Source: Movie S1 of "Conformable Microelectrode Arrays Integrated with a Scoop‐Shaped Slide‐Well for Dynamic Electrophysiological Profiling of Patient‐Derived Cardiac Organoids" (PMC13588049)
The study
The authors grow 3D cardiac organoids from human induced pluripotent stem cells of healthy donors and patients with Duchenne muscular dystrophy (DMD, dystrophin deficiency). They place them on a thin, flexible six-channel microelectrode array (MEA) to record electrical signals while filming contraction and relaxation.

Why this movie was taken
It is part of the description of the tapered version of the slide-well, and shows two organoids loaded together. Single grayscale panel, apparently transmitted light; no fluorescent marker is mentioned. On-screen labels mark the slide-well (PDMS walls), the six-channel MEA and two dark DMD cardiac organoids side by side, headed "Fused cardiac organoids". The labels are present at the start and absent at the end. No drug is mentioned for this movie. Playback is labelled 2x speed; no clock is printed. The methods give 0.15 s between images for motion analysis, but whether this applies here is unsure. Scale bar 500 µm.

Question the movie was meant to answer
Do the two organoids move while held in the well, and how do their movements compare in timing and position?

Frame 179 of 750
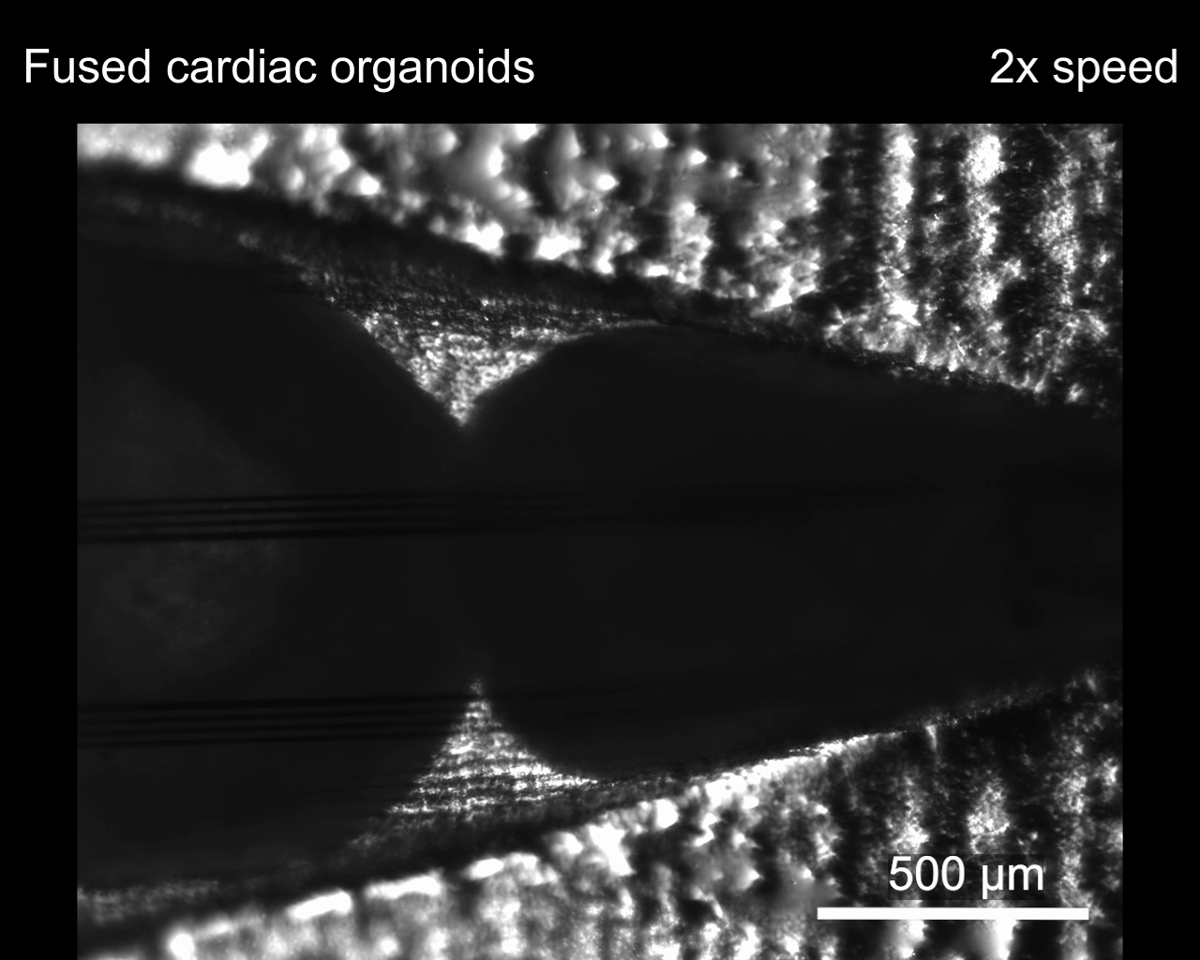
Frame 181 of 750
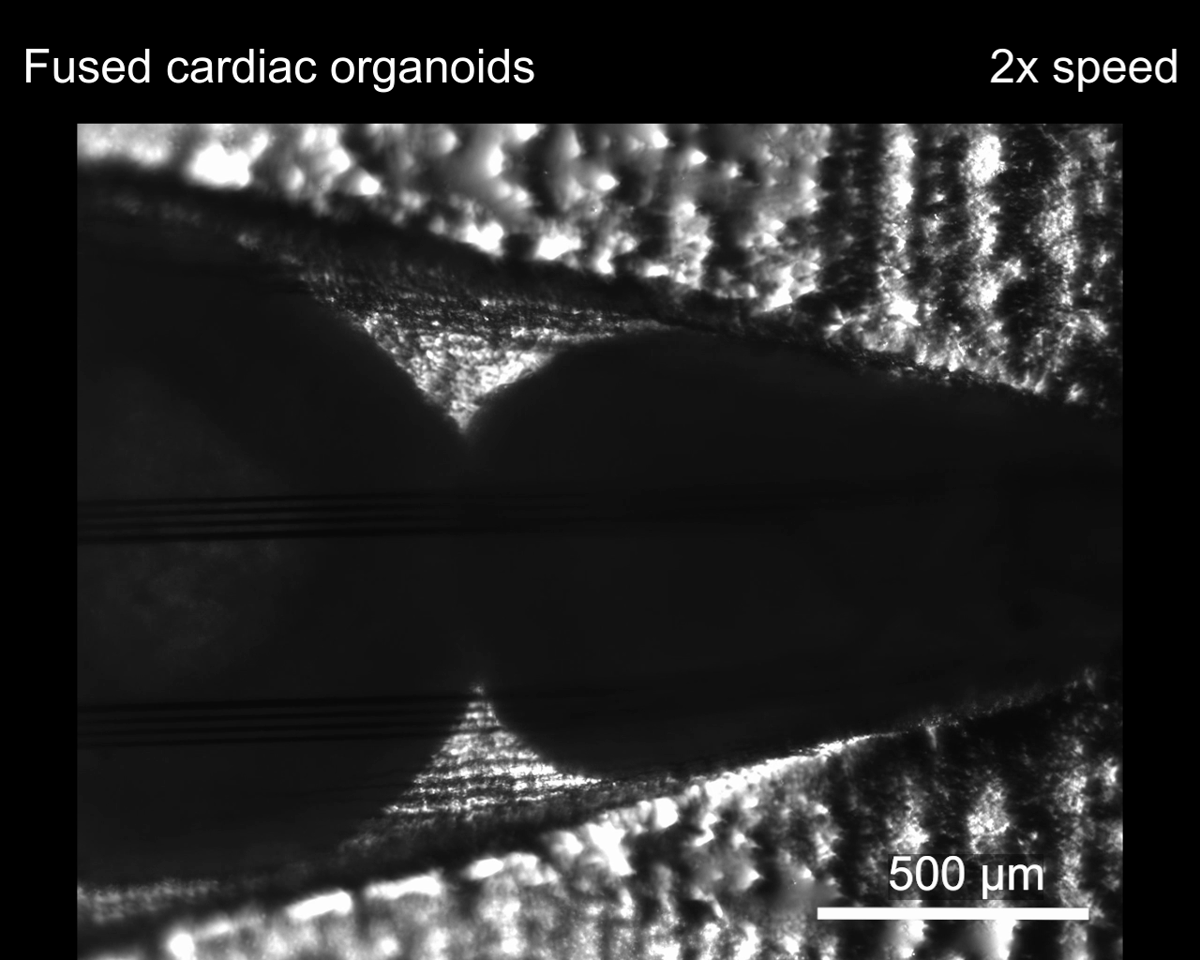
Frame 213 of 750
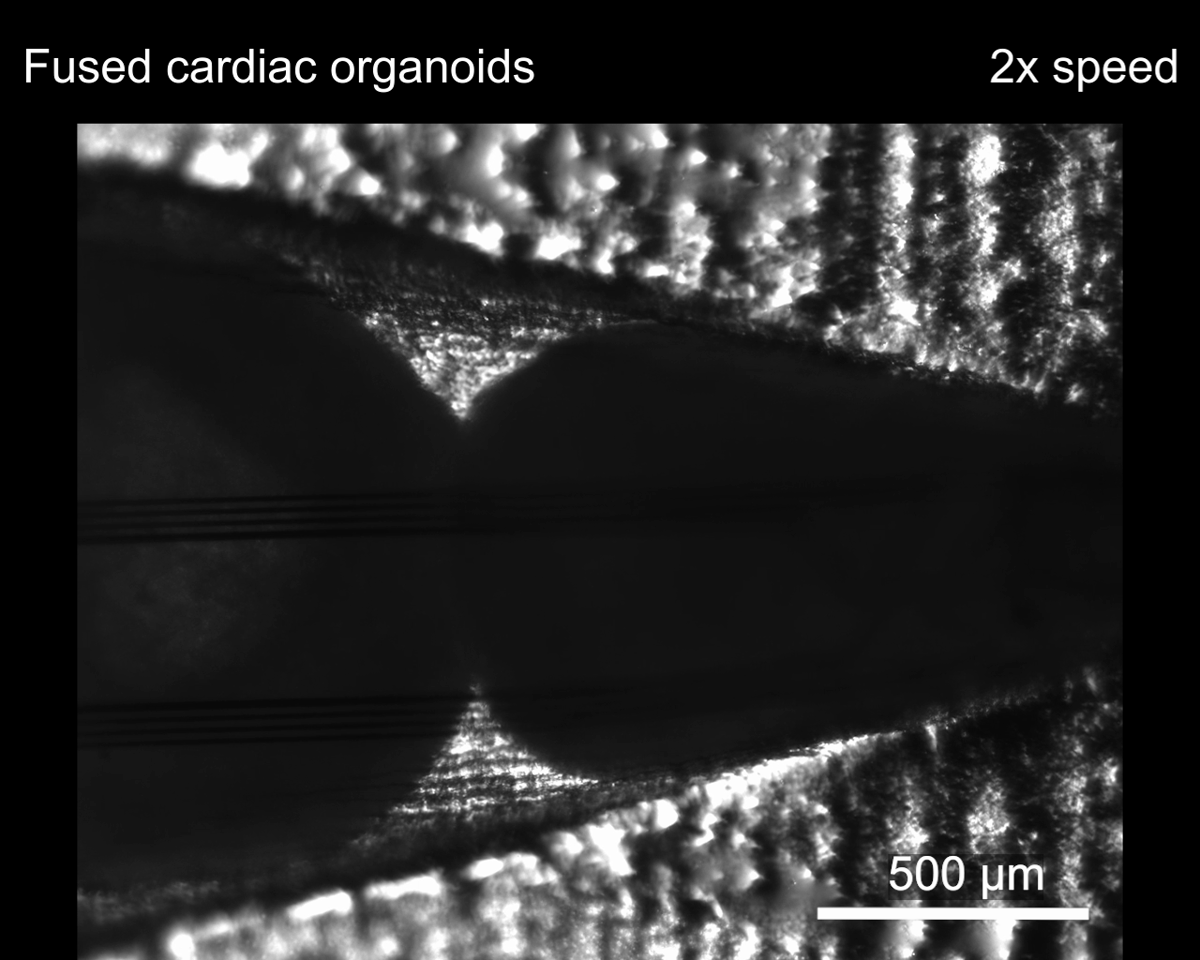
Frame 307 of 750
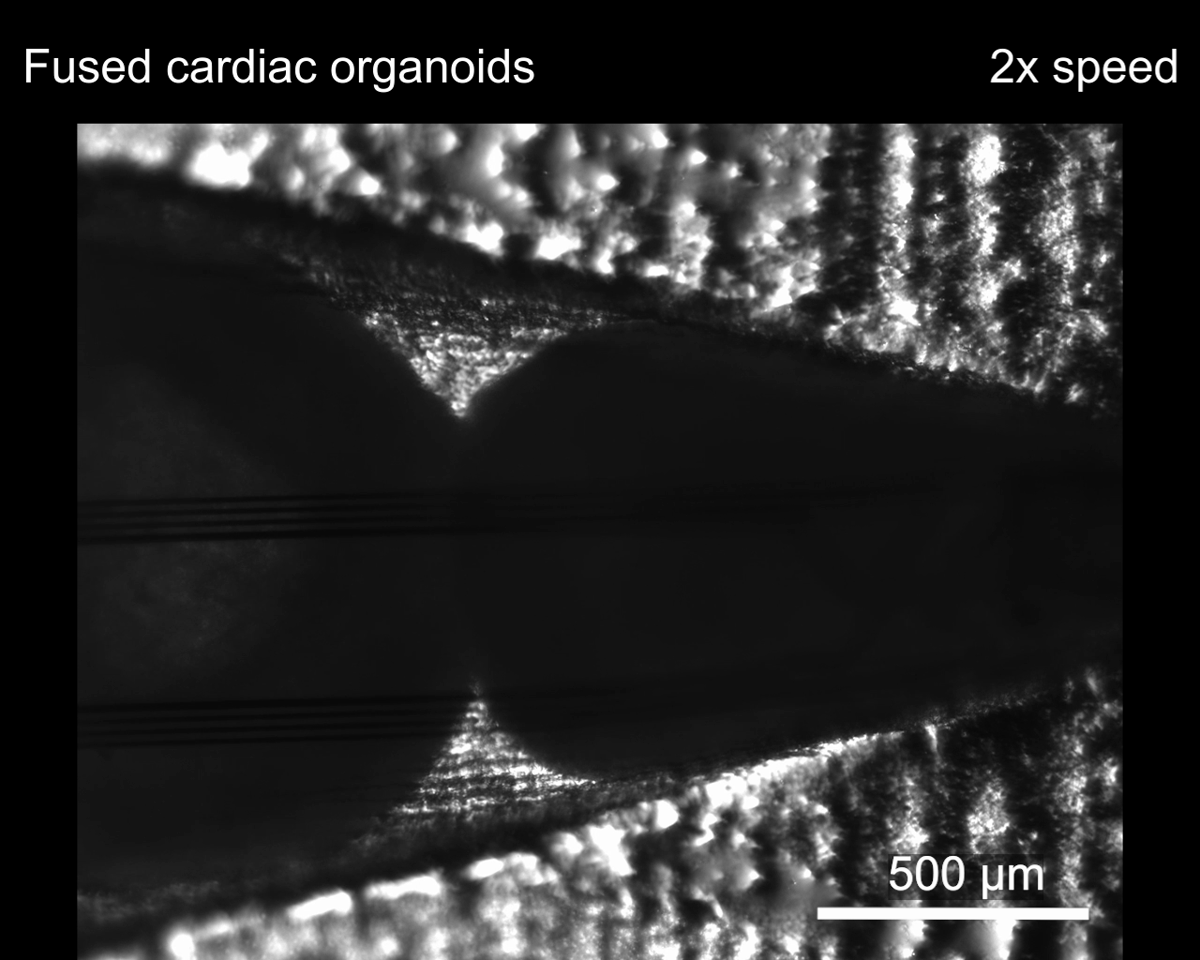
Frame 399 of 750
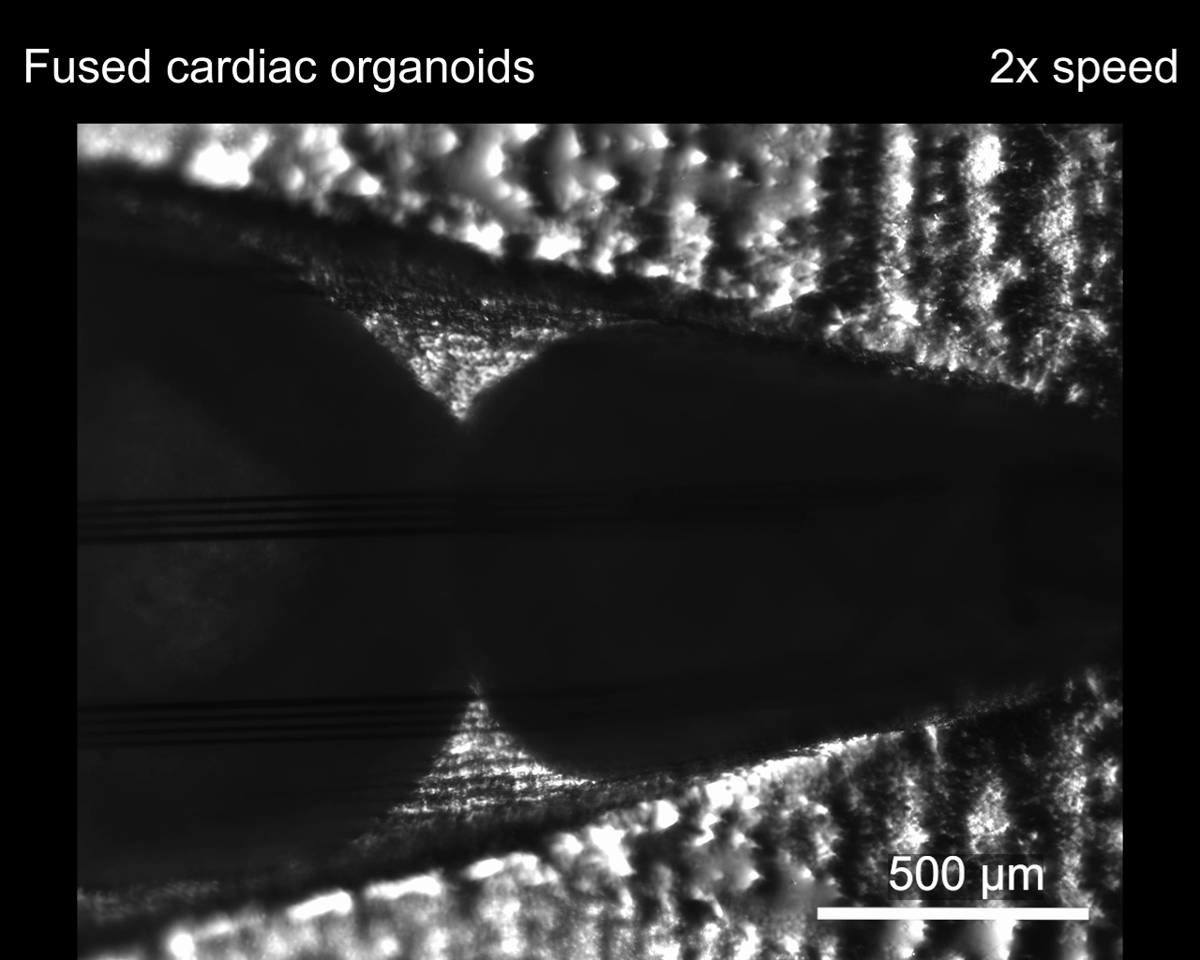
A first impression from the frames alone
The smaller-stroke, wide-end organoid starts first in all three shared beats, which suggests a fixed leader. Seen: all three beats are shared, with no unpaired beat. At frames 177 and 629 the wide-end shoulder has moved about 1 µm while its neighbour is still at rest. At 399 it has made about a third of its stroke, its neighbour under a tenth. Gaps also open hundreds of micrometres from the neck, which passive tugging by a neighbour that has hardly moved explains poorly. Established: in coupled cardiac tissue the fastest pacemaker entrains the rest, and stretch can also trigger beats. Inference: the dominant pacemaker is in or near the wide-end tissue, and the narrow-end organoid follows through gap junctions across the neck or through a mechanical trigger. The lead is only one or two frames, and wall restraint could hide the narrow-end tissue's first movement.

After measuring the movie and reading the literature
One fused heart organoid moves slightly before its partner
In one pair of fused patient-derived heart organoids that the authors describe as beating simultaneously, the first visible movement is in the organoid at the wide end of the holder in 3 of 3 filmed beats, ahead by less than one camera interval.

Two dystrophin-deficient cardiac organoids lie side by side in a tapering well, joined at a neck. The paper says they 'fuse and beat simultaneously'. The first reader claimed that the wide-end organoid starts each beat and may be a fixed leader. The tests that would show a leader (electrical or calcium timing, cutting the neck, turning the pair round) are not in the material, so that part stays untested.

The order itself is visible. The pair beats three times with no unpaired beat. At frames 177 and 629 the upper wide shoulder has moved 0.3-0.4 px, about ten times its rest noise or more, while the facing narrow shoulder has moved 0.02-0.04 px. Frame 399 catches the beat later, at 21% against 10% of stroke. At 10% of stroke the wide edge is earlier in six of six facing comparisons, every bootstrap interval above zero.

The lead is small and has limits. Repeated frames suggest camera sampling near 0.15 s, so a lag of some 25-70 ms lies inside one interval. By half-stroke only one of six intervals excludes zero, and measured in plain pixels the upper lead is gone by 1-2 px. The lower wide shoulder does not precede the upper narrow one, and in beat 2 the narrow organoid's upper wall band is already changing. So this is a gradient across the pair, starting at the upper wide side, rather than one whole organoid and then the other.

Wall friction could hide early narrow movement, so I also measured darkening inside the tissue. One kept frame after onset the wide core is at 44/70/46%, the narrow core at 24/50/4% and the narrow far end at 17/39/3%. Movie S2, of single organoids, shows no left-side lead in four beats, but does show upper ahead of lower. The vertical part of the order may therefore be instrumental; the left-right part is not explained that way.

I conclude that activation most likely (60%) reaches the wide-end tissue first in these three beats. Tens of ms over about a millimetre suits ordinary conduction in a cardiac organoid. Same-time activation with slower mechanics in the wedged organoid, and stretch triggering, remain open. Joined clusters can beat more slowly than either alone, so moving first need not mean being faster.

The paper's text reports the shared beat but not the order; its figures could not be opened. Spread across fused cardiac spheroids is established. This is a small new instance of a familiar behaviour.

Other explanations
1. Same-time activation, with slower or hidden early motion in the wedged narrow organoid (~25%). For: sub-interval lag, taper restraint, absolute lead gone by 1-2 px. Against: the narrow notch shoulder is free, and the narrow core darkens late in 3 of 3 beats. Slower narrow-end kinetics is not excluded.

2. Mechanical trigger: stretch by the wide organoid fires the narrow one (~8%). For: right order. Against: no consistent neck shift toward the wide side before narrow motion. Not excluded at this sampling.

3. Scan-order, blending or codec artefact (~5%). Against: row-by-row readout cannot make a left-right lag at equal height; the onset frames are not blends, because the ratio of onset-frame to next-frame fraction differs between regions; S2 shows no left lead. For: upper leads lower in both movies, so the vertical part of the order may be instrumental or optical.

4. Passive tug by the narrow organoid (~2%): unlikely, since the narrow shoulder is at rest at 177 and 629.

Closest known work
Nearest, PMC5929561 (opened). Same: fused cardiac spheroids with voltage maps of spread from one to the next, including delays. Differs: engineered spheroids, paced electrically from one end, delay located in a fibroblast spheroid.

PMC8178324 (opened). Same: two cardiomyocyte clusters placed in contact synchronise and regain their own rhythms when cut apart. Differs: the joint rhythm was slower than either alone, so an early mover need not be the faster one; no within-beat order in the passages I read.

PMC11838751 (opened). Same: activation order in a spontaneously beating cardiac organoid; mean speed 5.12 cm/s. Differs: a single organoid, electrical mapping.

PMC6864514 (not opened, listed): engineered pacemaker spheroids.

Left as new: only a mechanically seen, sub-interval order in one spontaneously beating, patient-derived DMD organoid pair (3 beats).

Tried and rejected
Neck-seam centroid: noisy and inconsistent between windows. Phase correlation of interior texture: biased to zero by fixed pattern; replaced by least squares, whose beat-1 fit failed in two windows because of label pixels. Tracking of the lower neck tip and the narrow lower far edge failed, not used. Interior darkening with an early baseline was contaminated by drift in beat 1; repeated with a late baseline. The first S2 onset detector fired early in beats 2 and 4; redone. My earlier count of 12 of 12 lag comparisons mixed the 10% and 50% levels; only the 10% level is significant throughout.

